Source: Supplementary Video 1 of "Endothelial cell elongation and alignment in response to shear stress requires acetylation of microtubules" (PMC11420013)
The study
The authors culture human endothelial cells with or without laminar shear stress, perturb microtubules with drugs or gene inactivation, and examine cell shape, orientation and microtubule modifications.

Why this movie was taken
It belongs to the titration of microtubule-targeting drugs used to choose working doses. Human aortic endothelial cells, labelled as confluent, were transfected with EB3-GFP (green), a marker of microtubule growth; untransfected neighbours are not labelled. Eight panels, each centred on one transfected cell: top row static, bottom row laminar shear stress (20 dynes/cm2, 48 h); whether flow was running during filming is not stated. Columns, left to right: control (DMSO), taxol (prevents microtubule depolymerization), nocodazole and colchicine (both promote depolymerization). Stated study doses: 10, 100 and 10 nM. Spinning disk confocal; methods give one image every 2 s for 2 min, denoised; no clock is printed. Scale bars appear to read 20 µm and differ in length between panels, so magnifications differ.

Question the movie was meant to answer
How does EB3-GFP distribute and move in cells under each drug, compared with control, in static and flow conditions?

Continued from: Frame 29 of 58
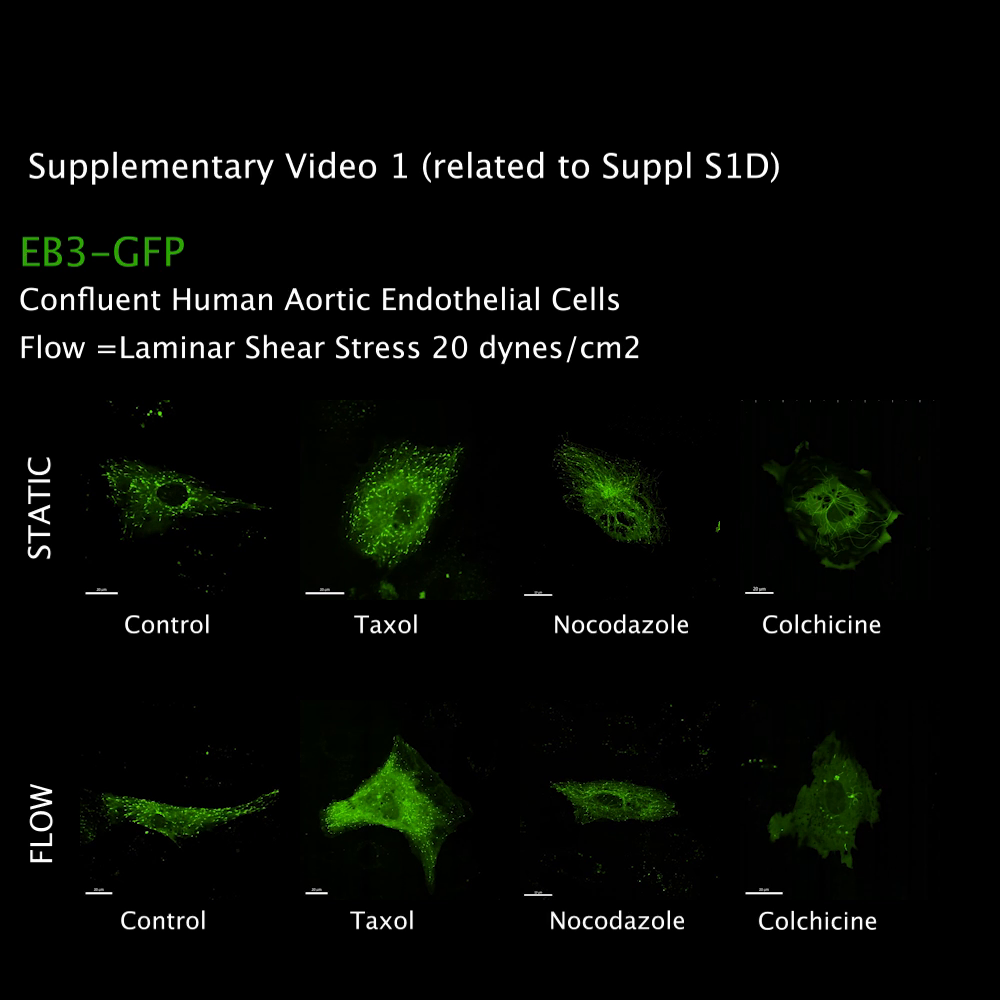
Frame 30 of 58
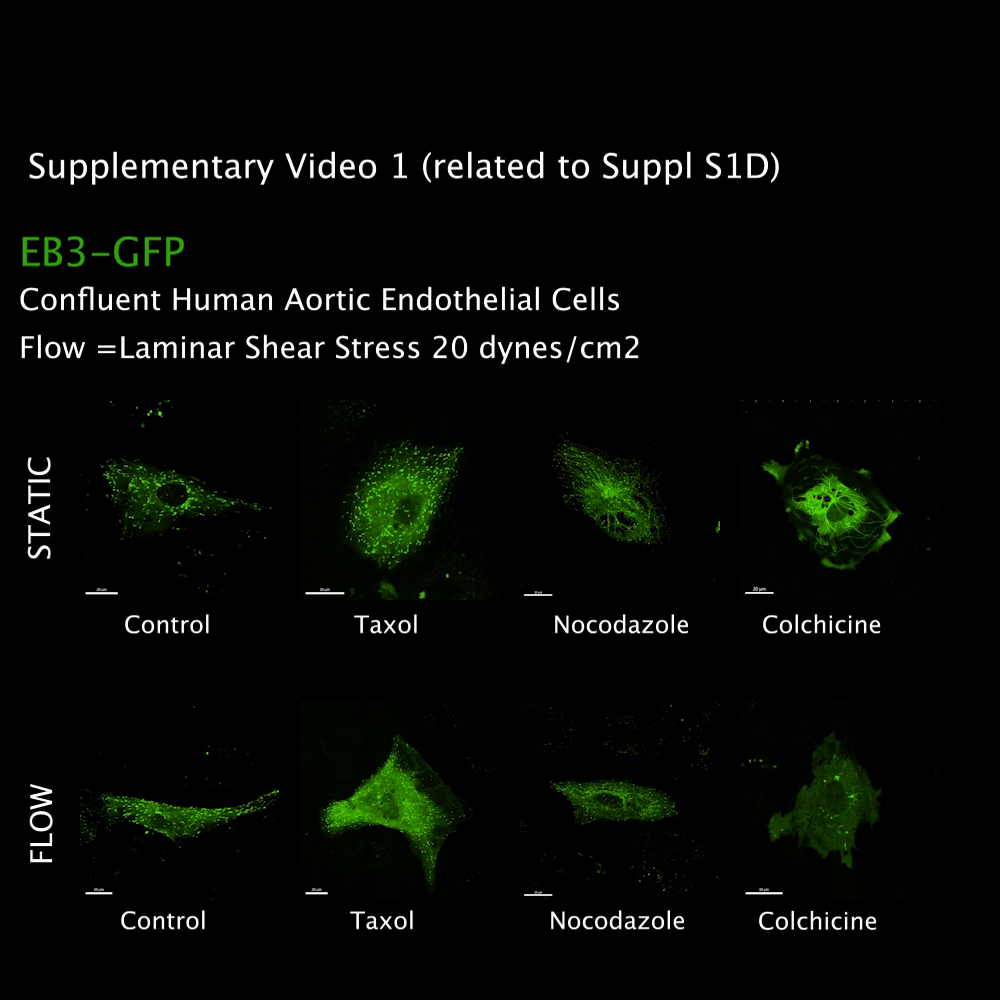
The static colchicine cell has not suddenly gained microtubules. Its perinuclear cytoplasm, lattice-coating EB3 and flat edges all brighten sharply within one frame step, and the picture returns almost exactly to how the cell looked at the very start, in brightness and in the layout of filaments and vacuole-like gaps. From other work, new tubulin would lengthen plus ends by about a µm at most in 2 s, and EB3 moving onto microtubules should deplete the cytoplasm, not brighten it too. An early image placed out of order explains this best, so the jump is not a drug response. It does confirm that the polymer seen at the start is still recognisable in the same places shortly before this step.

In the static nocodazole cell, the radial array and its central focus hold without a measurable change. The sheared colchicine cell's rayed spot stays fixed, still without an outward stream of comets.

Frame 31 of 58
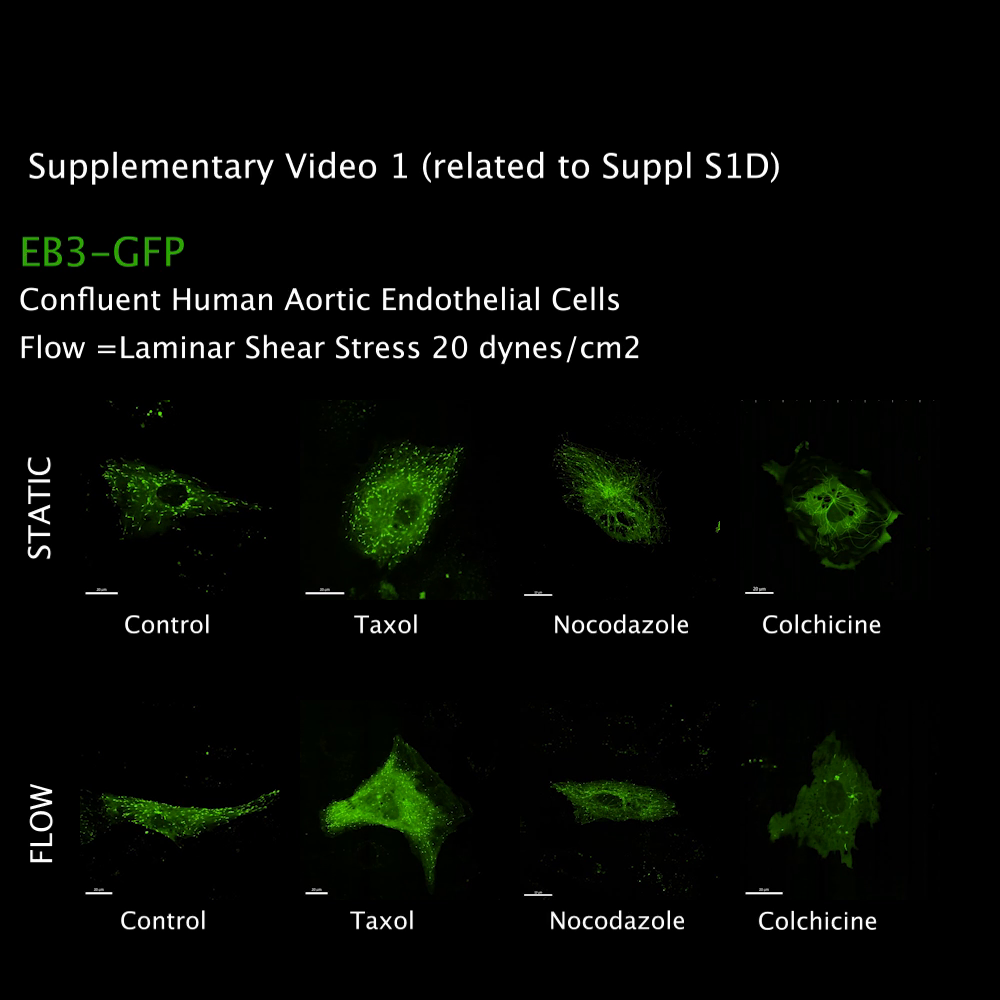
The static colchicine cell keeps its microtubules while the extra EB3 brightness of the previous step disappears, again within one frame step. Perinuclear cytoplasm, coated filaments and flat edges return together to the level expected from their slow recovery before the flash, and the long peripheral filaments keep their bends and reach. Disassembly would shorten or remove filaments, and EB3 coming off the lattice would raise the cytoplasmic haze, so neither fits. The sequence simply resumes after one out-of-place image, with no sign of a restart.

With less perinuclear glare, filaments can again be seen converging on a point beside the nucleus, among the vacuole-like gaps. This is probably the centrosome, so at least part of the surviving array seems to remain organised around it despite colchicine.

Static nocodazole keeps its focus and radial array, with only slight shifts among its dots. The sheared colchicine cell's rayed spot stays fixed, with no outward comet stream, and comets keep advancing in both controls.

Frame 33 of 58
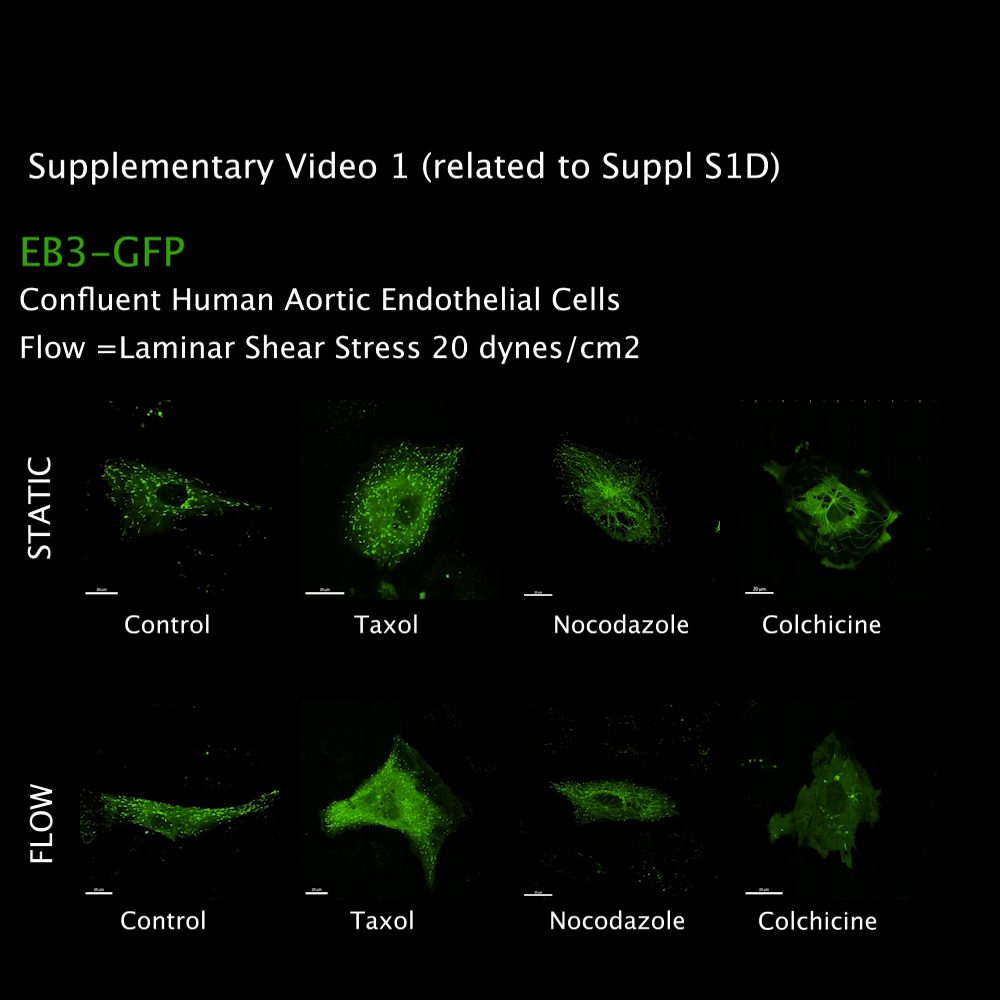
Plus ends in the static control keep growing through this roughly 4 s interval, although the cell appears for one step to exchange nearly all its EB3 comets. At frame 32 the dashes jump to an unrelated arrangement, far more than comets moving under 1 µm per step could produce, and at frame 33 they return to where two steps of ordinary growth would put them. An image out of its proper order, as in static colchicine just before, explains this; a burst of turnover does not.

The static taxol cell keeps EB3 on many ends, but its marks are somewhat shorter than the control's and shift less at each step. In other cells, comet length follows growth speed (PMC8606533), so this fits slower elongation, though resolution differs between panels. The sheared taxol cell's marks cannot be compared in length because of its lower magnification and haze.

The static colchicine cell keeps its coated array as its brightness creeps up. Both nocodazole cells and the sheared colchicine cell's rayed spot show no clear change.

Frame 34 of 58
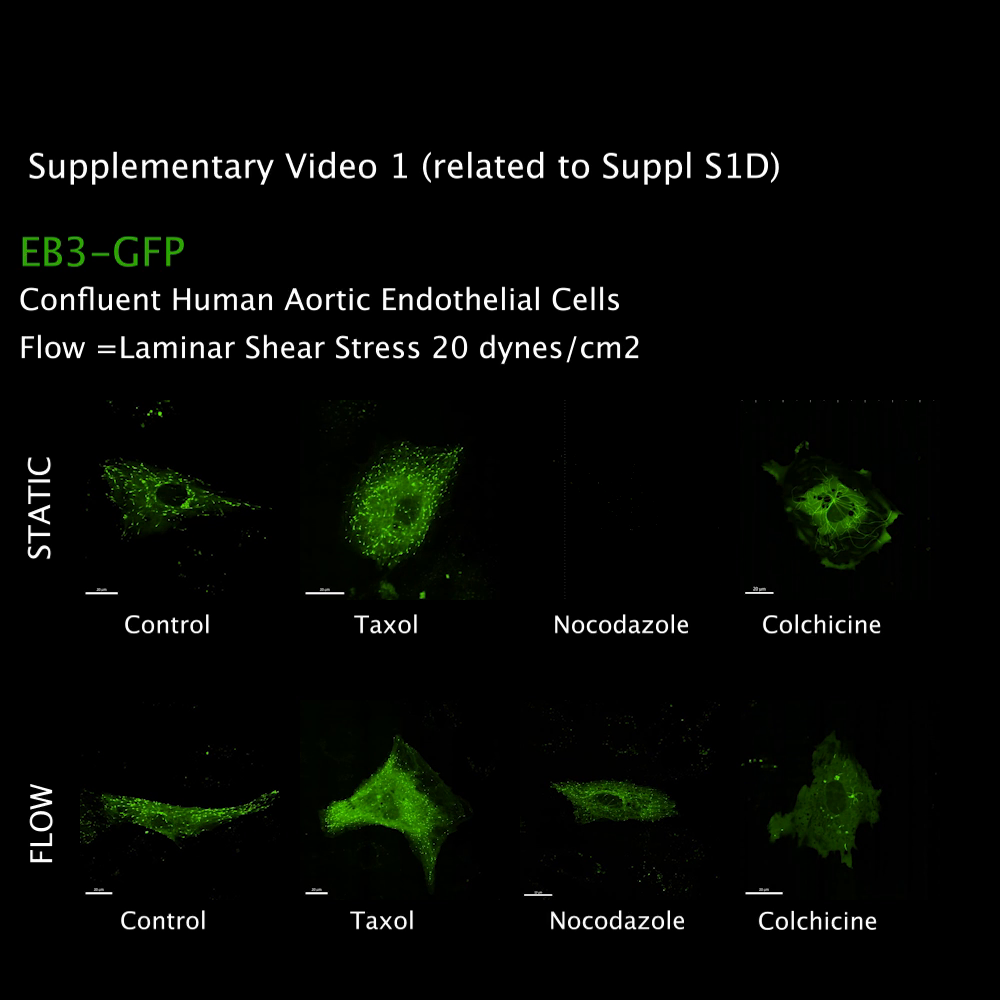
The static nocodazole cell has almost certainly not lost its microtubules, even though its radial array, central focus and nearly all its dots vanish in one frame step, about 2 s if the stated interval holds. Nocodazole does promote depolymerisation, so a sudden collapse is worth considering. From other work, though, shrinking ends would clear only a µm or so in that time, and the freed EB3 would remain as cytoplasmic haze, whereas here no haze is left. The bright fragment outside the cell and the scale bar disappear too, as happened in the sheared control, so a single blank frame fits best. This frame says nothing about the drug's effect.

The sheared nocodazole cell, under the same drug, keeps its speckled, elongated pattern. EB3 marks shift slightly again in the static taxol cell, consistent with slow growth, while static colchicine keeps its coated array.

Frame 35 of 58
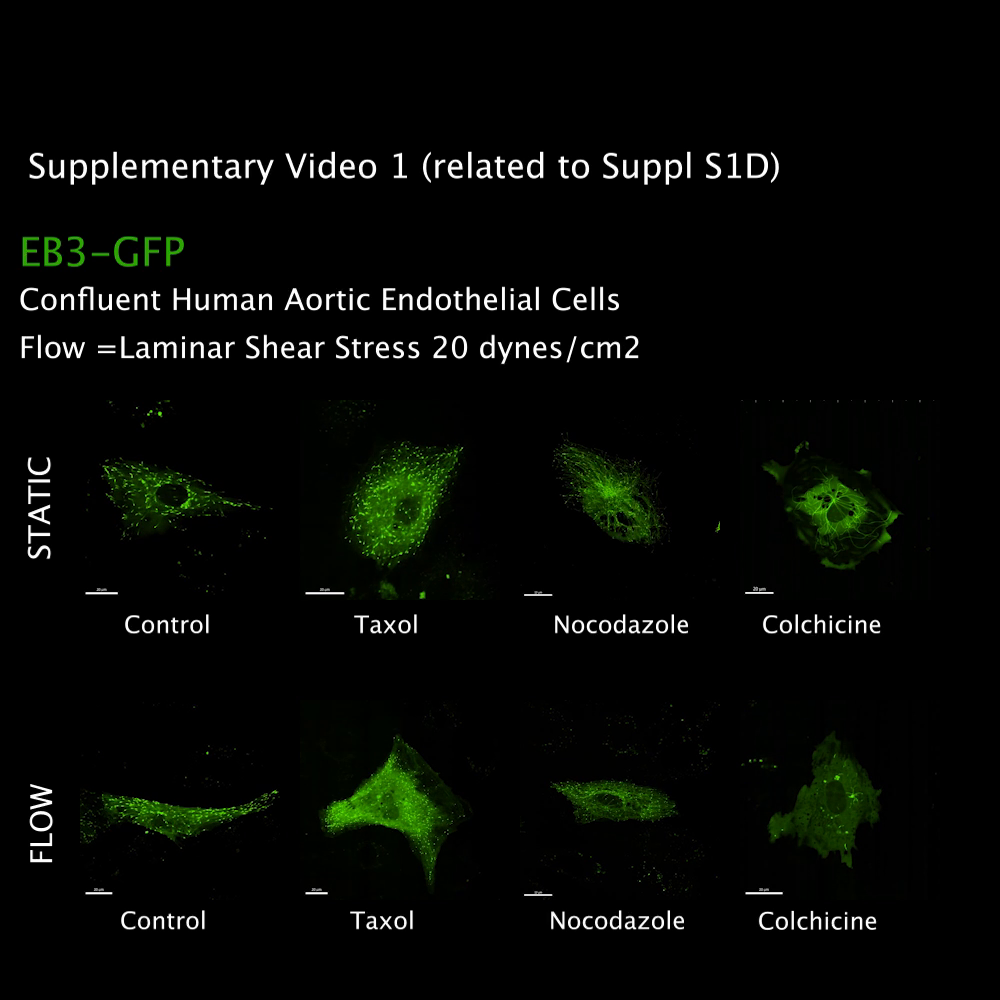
The static nocodazole cell still has its whole microtubule array: the filaments, their focus beside the nucleus and the peripheral dots all return in one frame step, together with the scale bar and the fragment outside the cell. Real regrowth after a collapse would spread outward from the centrosome over minutes, so the previous image was simply blank. Filaments and dots reappear close to where they were just before it, not as they were at the start, so the clip did not restart and its timing carries on.

Many of the filaments run out from the focus and appear to end in a brighter dot near the cell edge, so EB3 is enriched at tips as well as present along the lattice. In HT1080 cells, 30-50 nM nocodazole slowed EB3 comets, and higher doses left comets on nearly stationary microtubules (PMC8606533); this array, with dots that hardly advance, fits that. High EB3 expression could explain the lattice signal instead.

EB3 marks shift slightly in the static taxol cell, while the sheared nocodazole and both colchicine cells keep their patterns.

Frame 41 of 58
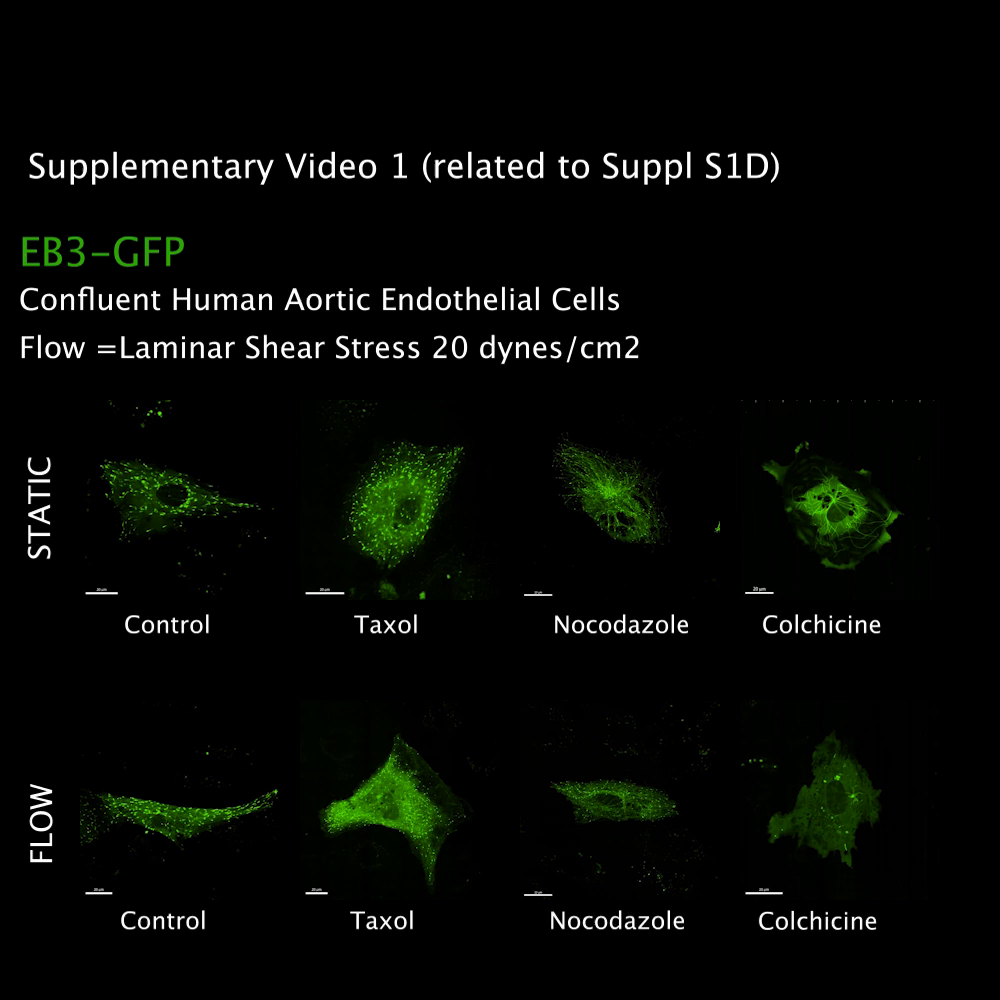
Comets keep running outward at close to 0.4 µm/s in both control cells, while the static nocodazole and colchicine cells hold a largely fixed microtubule scaffold. Over roughly 12 s, if the 2 s interval holds, about a quarter of the marks followed in the static taxol cell also move straight, mostly outward, but at only about 0.15 µm/s. Taxol at this dose therefore leaves EB3-bound ends that still elongate, though far more slowly than the control's.

Static nocodazole brightens for one step at frame 36, when it looks almost exactly as it did at the start, and sheared taxol jumps for single steps at frames 36 and 40. These are further images out of order, not rescue or collapse, and both cells carry on afterwards as before. Otherwise the nocodazole filaments keep their focus and paths, with only small shifts among the dots, so no shortening is visible. Static colchicine keeps its long, curved, EB3-coated filaments, but high EB3 expression may itself help to stabilise or coat them.

The sheared nocodazole cell keeps its speckles, and the sheared colchicine cell's rayed spot stays beside the nucleus without an outward comet stream.

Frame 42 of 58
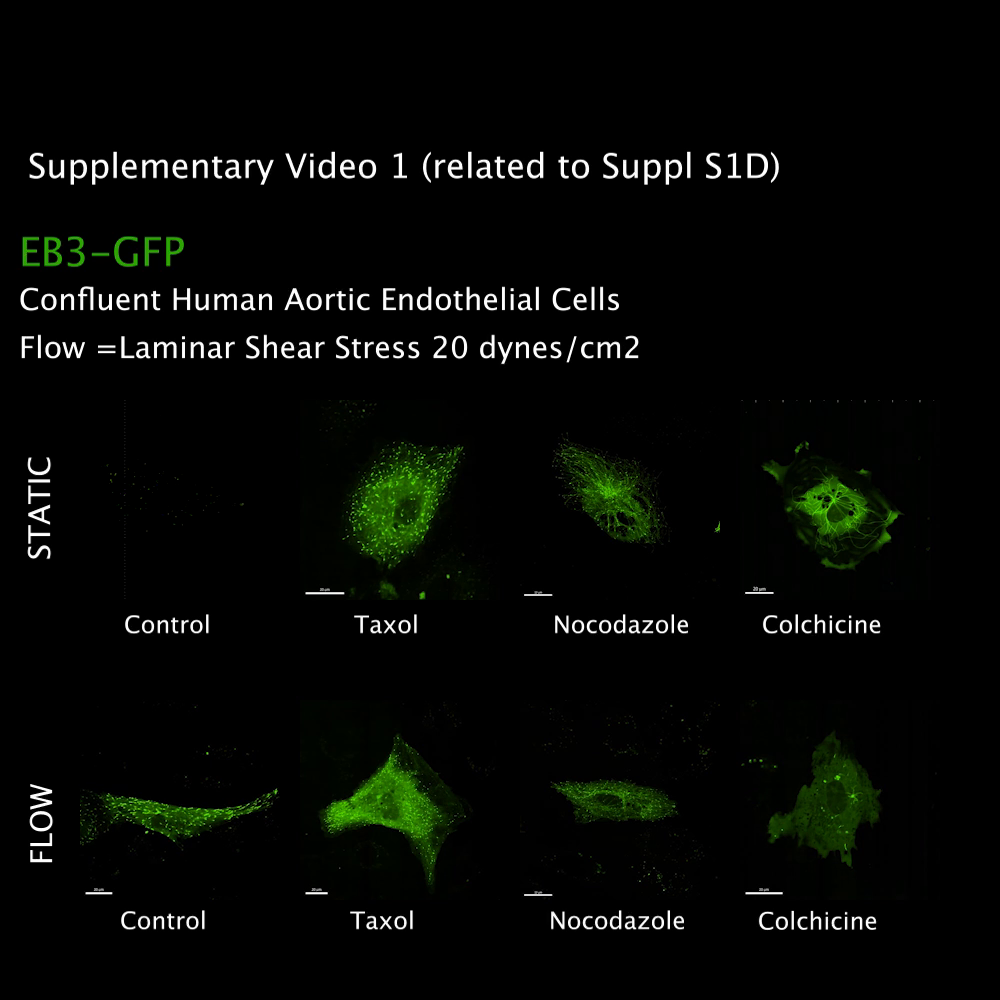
The static control cell has almost certainly not stopped growing its microtubules, although its EB3 dashes, cytoplasmic haze and nuclear outline vanish in one frame step, leaving only faint dots within its former outline. A real arrest, known from other work to strip EB3 from plus ends within seconds, would release it into the cytoplasm and leave the haze. Here the haze, the neighbouring cells' spots and the scale bar go too, so this is another blank frame.

The sheared control and static nocodazole cells blanked at earlier, different frames and each then carried on where it should, so these are isolated lost images in separate clips. No shared stimulus is acting on the cells.

EB3 marks in the static taxol cell again shift slightly within a steady outline, consistent with slow growth. The nocodazole and colchicine cells keep their patterns.

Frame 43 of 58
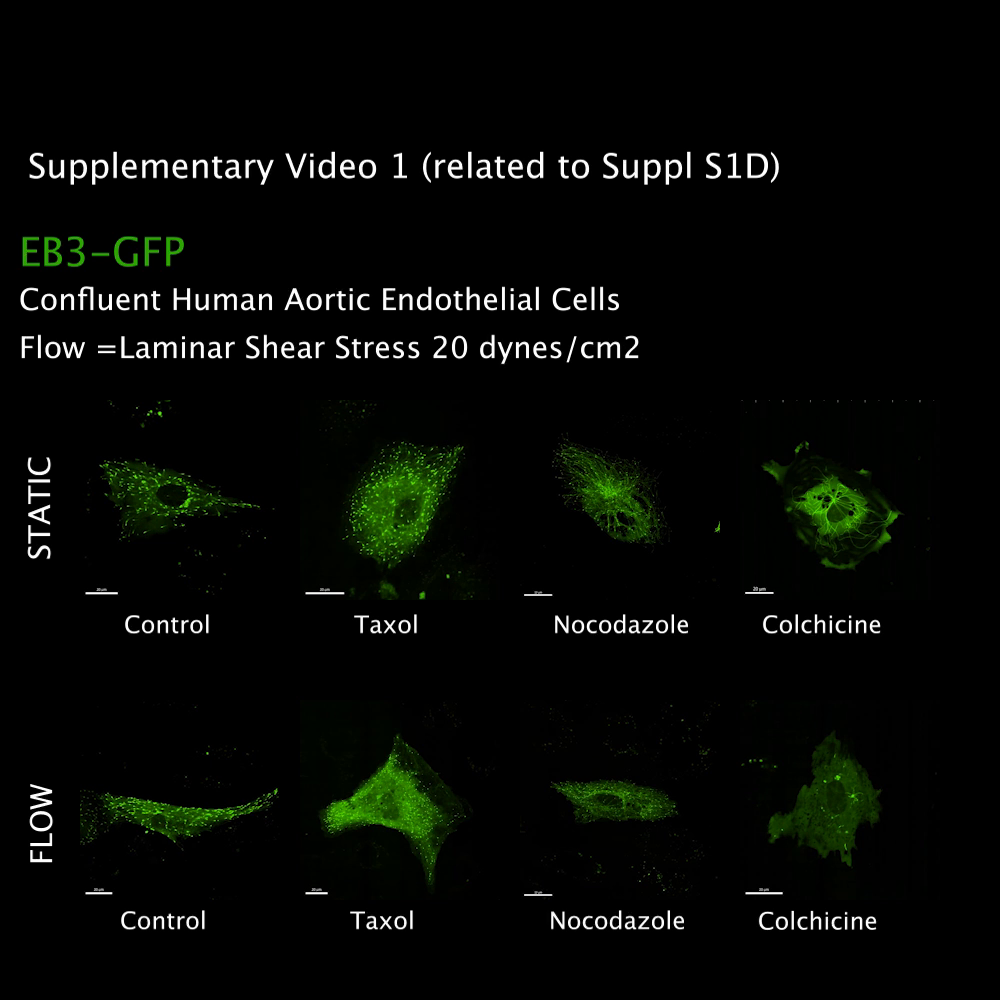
The static control cell still has its growing microtubule ends: EB3 dashes, cytoplasmic haze and the dark nucleus return in one frame step, together with the scale bar and the spots over unlabelled neighbours. This supports the blank-frame reading, because real recovery from arrest would not restore those too. Many of the moving comets reappear about two steps further along their paths, so growth continued through the gap.

In the restored cell, EB3 sits mostly in short, separate dashes with little signal on the lattice between them, as expected when it binds mainly newly added tubulin. The static nocodazole and colchicine cells instead show EB3 along long filaments, through drug action, higher expression or both. A bright cluster sits on the side of the nucleus facing the tapered end, but comets fan out mainly from the opposite side, so the centrosome is more likely there. Dashes line up lengthwise in the tapered end and had been moving toward its tip, so microtubules there follow the cell's axis with plus ends outward.

The drug-treated cells show no clear change in their overall patterns.

